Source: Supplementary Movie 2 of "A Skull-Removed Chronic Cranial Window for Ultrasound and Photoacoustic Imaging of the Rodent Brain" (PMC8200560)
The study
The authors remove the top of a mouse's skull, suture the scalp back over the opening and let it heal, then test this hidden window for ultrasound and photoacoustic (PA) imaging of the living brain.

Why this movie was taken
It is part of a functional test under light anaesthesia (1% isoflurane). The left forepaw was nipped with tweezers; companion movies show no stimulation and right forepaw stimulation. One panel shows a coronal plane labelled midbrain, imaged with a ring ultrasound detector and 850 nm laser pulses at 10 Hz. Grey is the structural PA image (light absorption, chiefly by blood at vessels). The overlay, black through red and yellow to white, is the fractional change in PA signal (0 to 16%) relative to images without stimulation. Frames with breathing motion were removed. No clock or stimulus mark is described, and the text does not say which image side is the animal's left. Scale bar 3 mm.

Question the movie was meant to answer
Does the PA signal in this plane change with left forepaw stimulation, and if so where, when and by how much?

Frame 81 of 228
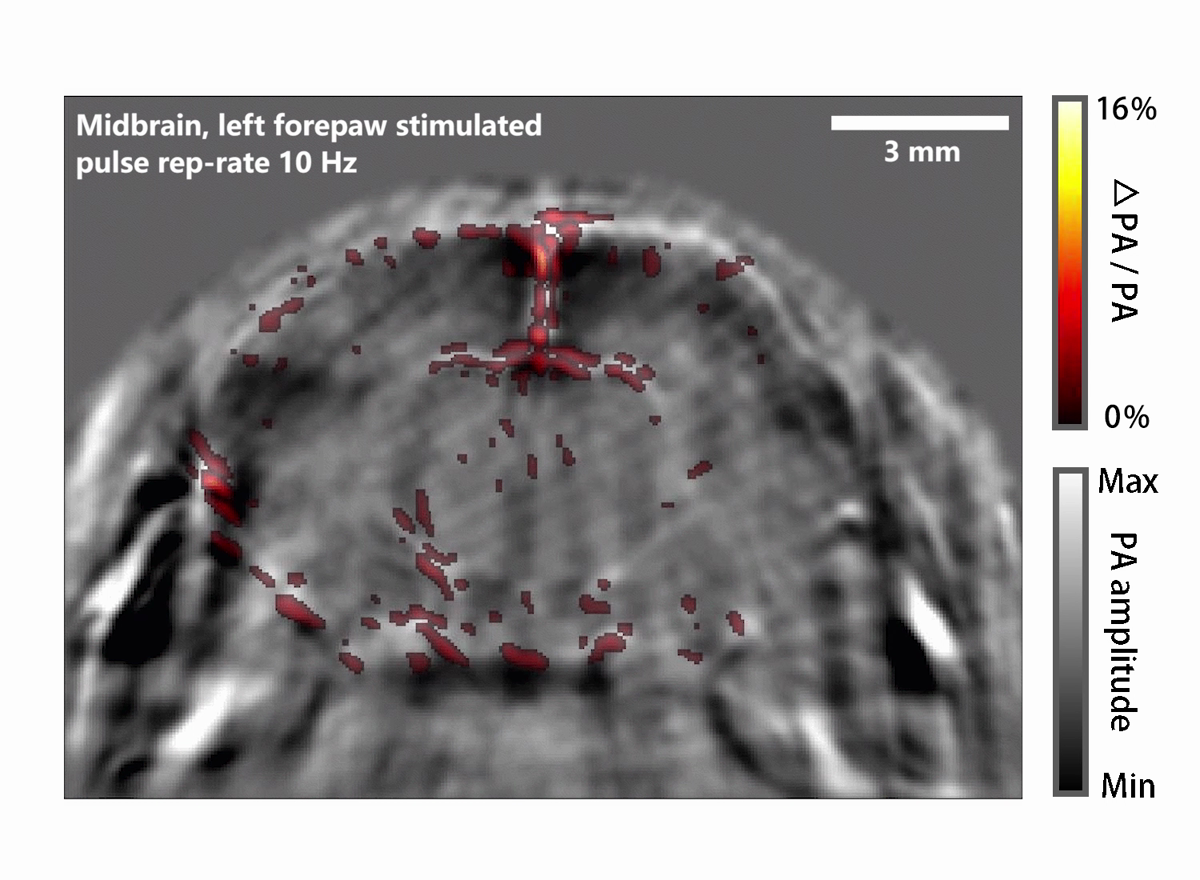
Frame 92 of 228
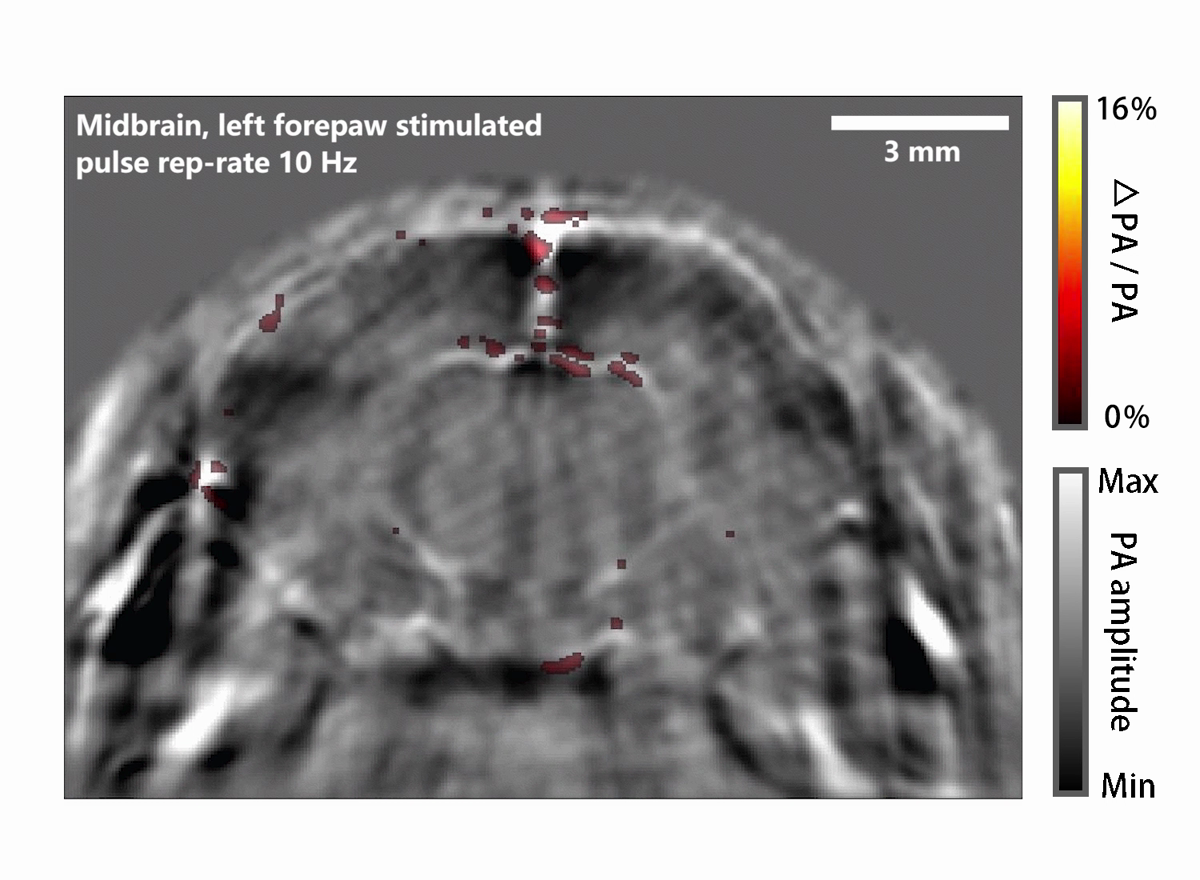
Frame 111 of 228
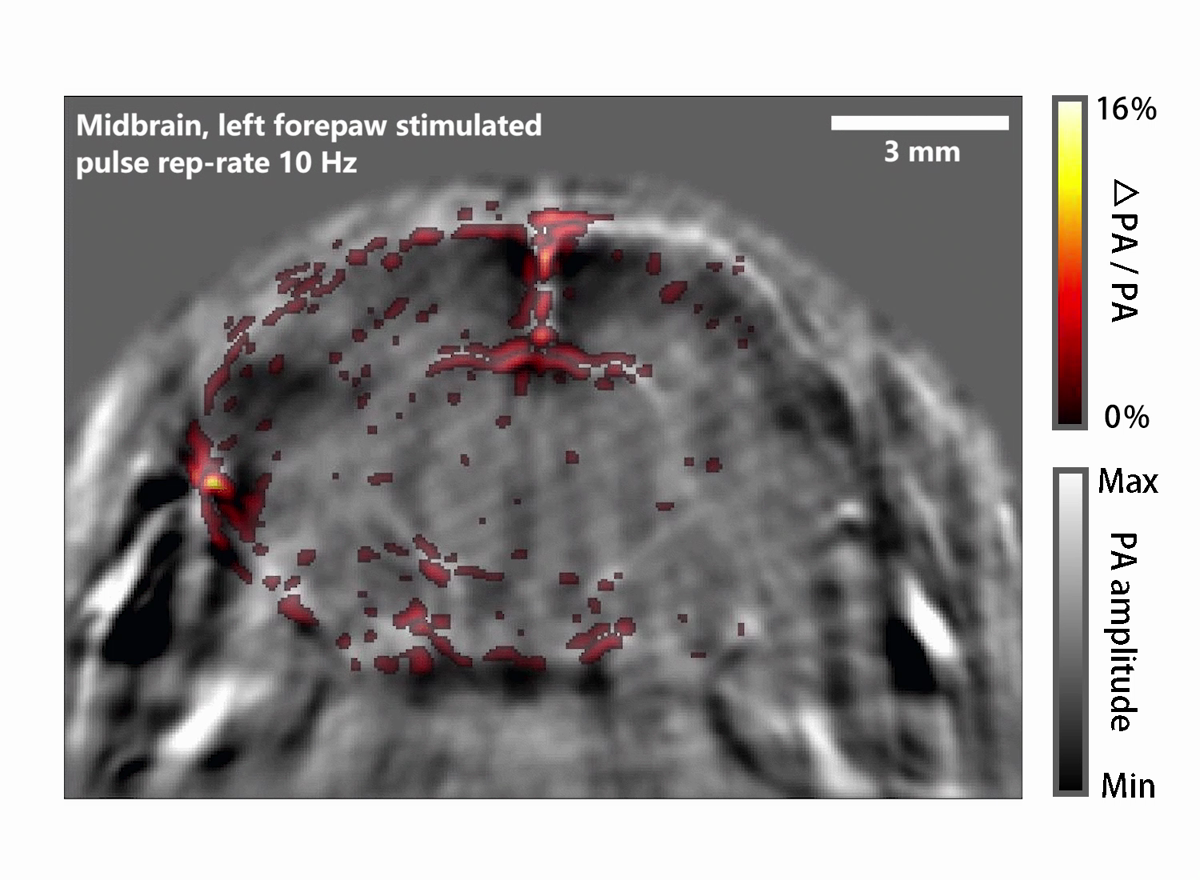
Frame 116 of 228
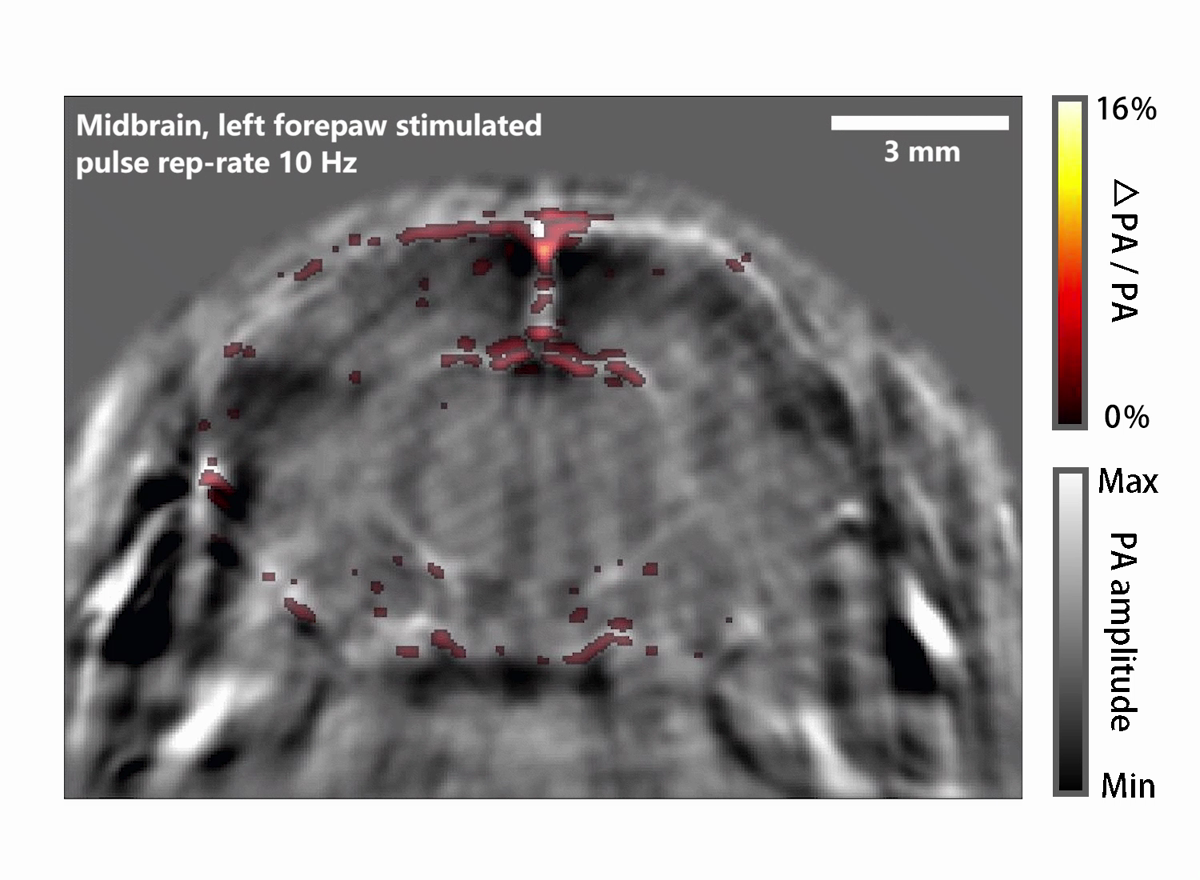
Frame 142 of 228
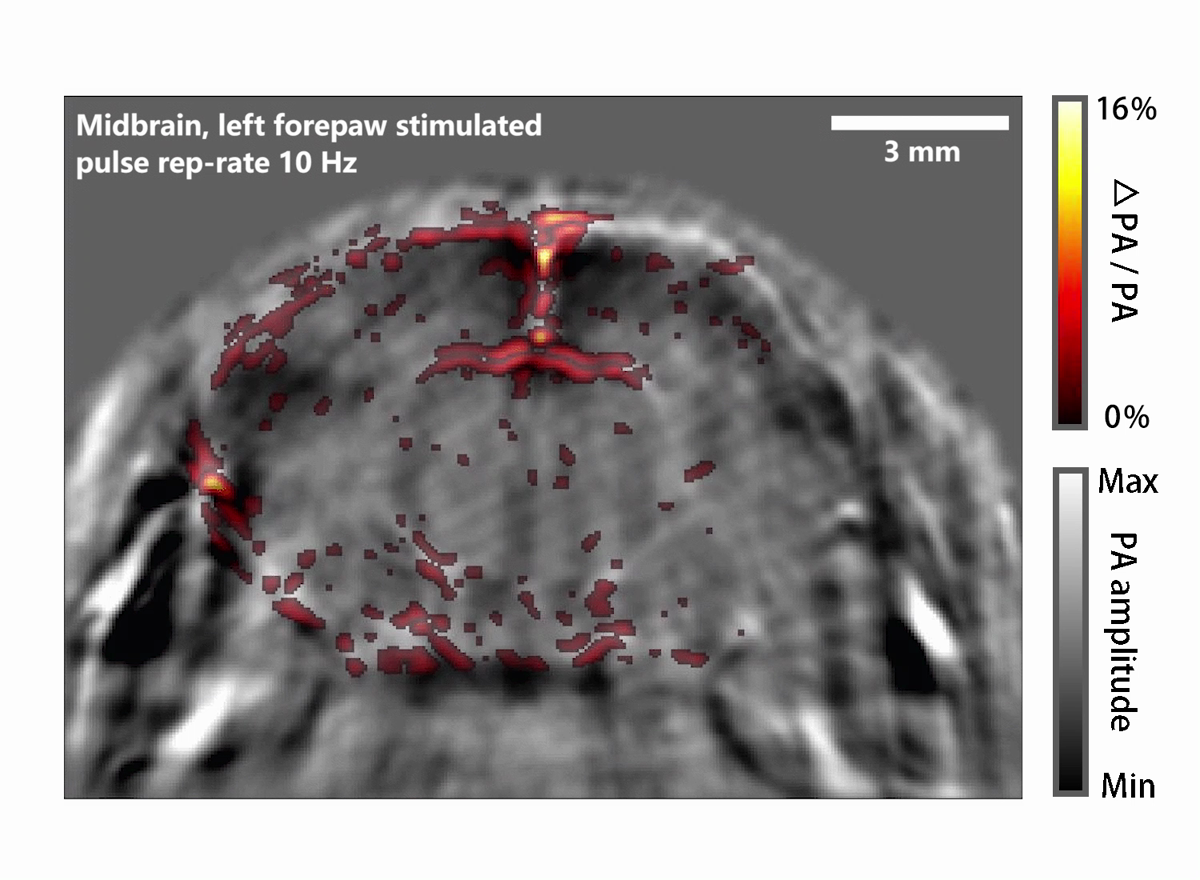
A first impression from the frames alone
One-sided and midline patterns take turns. Seen in frames: the lateral vessel dominates in 91, 110 and 175, while the sinus and arch dominate in 116, 168, 194, 214 and 220 with the lateral vessel weak. The pattern flips within a single image at 111 to 116, and late rises are midline-led. One shared laser-energy gain cannot do this. Inference: two vascular territories caught at different pulse phases, or two modes of head movement. The late dominance of the midline pattern may mark a changed posture or a changed circulatory state.

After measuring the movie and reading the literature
Two colour patterns, sorted by vessel direction
In this one mouse brain movie the coloured 'activity' takes two layouts that change from image to image and differ mainly in which vessel directions light up, which hints at small leftover movements but does not prove them, because one half of the picture stays dark where simple movement should colour it.

The first reader said that a one-sided lateral vessel and the midline take turns as the strongest colour. The named images mostly hold up. From 111-113 to the next image, the sinus falls only from 24.5 to 18.3 while the lateral vessel falls from 24.8 to 2.5; at 213-215 a brighter sinus comes with a lateral vessel of 3.9. One gain plus a threshold cannot do this.

But it is not turn-taking. The two usually rise together (r 0.68). Of 57 active images, 12 are midline-led, 15 lateral-led and 30 neither. All 12 midline-led images come from frame 114 on, against 0 of 28 active images before, yet lateral-led ones also recur late.

What separates the patterns is partly vessel direction. The vertical midline column outweighs the horizontal deep arch in 14 of 15 lateral-led images but in 3 of 12 midline-led ones. Shifting the movie's own grey image gives a column-to-arch ratio of 5.69 sideways and 0.39 vertically; observed medians are 4.2 and 0.62. Leftover displacement in two directions is therefore my leading reading, at about 40%.

Several results speak against it. A rigid vertical shift should colour both upper arches equally, but the right is coloured in 1 of 88 image runs and the left in 61. Double lines around the deep arch, expected from displacement, occur in 32 of 46 measurable images but in none of the 11 midline-led ones. A flipped overlay fits a shift almost as well as the true one (0.41 against 0.44), and the midline-led average fits simple gain at least as well. So whole-head shift alone is excluded; rotation, non-rigid motion and one-sided masking were not tested.

In movie 3 the coloured upper arch is on the other side, as the stimulated paw is. This favours a real one-sided response, or one-sided processing, mixed with whatever else varies. An arterial versus venous split fits the vessel labels in Figure 4, but neither of the two other testable movies shows it.

The paper removed breathing frames and normalised laser energy, and its Figure 8 plots only hemispheric traces. It does not mention the split. Related papers describe motion between photoacoustic frames and motion artefacts in ultrasound brain imaging. What is seen is a direction-sorted split in one movie; its cause is untested. Registering the raw frames, with ECG, would decide it.

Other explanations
1. Real one-sided response plus a separate common change: about 25%. For: the coloured upper arch switches with the paw (movie 2: left 61, right 1 of 88 runs; movie 3: left 12, right 61 of 82), which motion does not naturally explain. Against: images flip one to the next, fast for a neurovascular response (established knowledge); no stimulus mark.
2. Illumination, residual energy or processing effects such as one-sided masking: about 20%. For: near-absence of right-side colour; midline-led map fits gain well (0.55). Against: one gain cannot make two patterns; gain fits the lateral-led and balanced maps poorly (0.28, 0.32); energy was normalised to an ink tube. Masking untested.
3. Two vascular territories at different pulse phases (artery-labelled column plus lateral vessel against sinus plus deep vein): about 10%. For: Figure 4 labels of comparable structures; a mouse heartbeat near or above 5 Hz would alias at 10 Hz (established knowledge). Against: pairing absent in movies 3 and 6 (column-lateral partial r 0.14, -0.10). ECG test cannot be run, and the lateral vessel is not identified.
4. Threshold only: about 2%; excluded as sole cause by 111-113 against 213-215.
The remainder is unassigned.

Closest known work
Nearest opened: PMC5974565 (passages). Same: displacement between frames of tomographic photoacoustic series is real and measurable. Differs: breathing detection, no paw test, no sorting by vessel direction.
PMC13058852 (passages). Same: motion gives structured false signal, stronger at lateral parts and brain edge. Differs: Doppler ultrasound, awake mice.
PMC11286379 (opened, keyword search only, no match for motion, artifact or superior sagittal): visually evoked photoacoustic responses.
PMC8259315 (not opened, abstract): pulse-related vessel displacement in human fingers.
What is left as new: only the description, in one movie, of colour sorted by vessel direction. The search covered under ten open-access queries.

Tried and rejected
- One component plus threshold: PC1 is only 49%; not enough.
- Lead, lag or rhythm: none; correlation only at zero lag.
- Gradual drift: rho 0.13, p 0.33; the late effect is an added class of images.
- Rigid whole-head shift as sole cause: rejected by the right side.
- Centred double line as a sign of motion in every pattern: not met in midline-led images, 0 of 11.
- Best-angle fit: weak, not relied on.
- Pose: the rest midbrain movie is 38 rows and 10 columns away, movie 3 only 2 px, so the head moved between recordings; which images were the reference is unstated.
- Scale-bar reading failed, so shifts are in pixels.

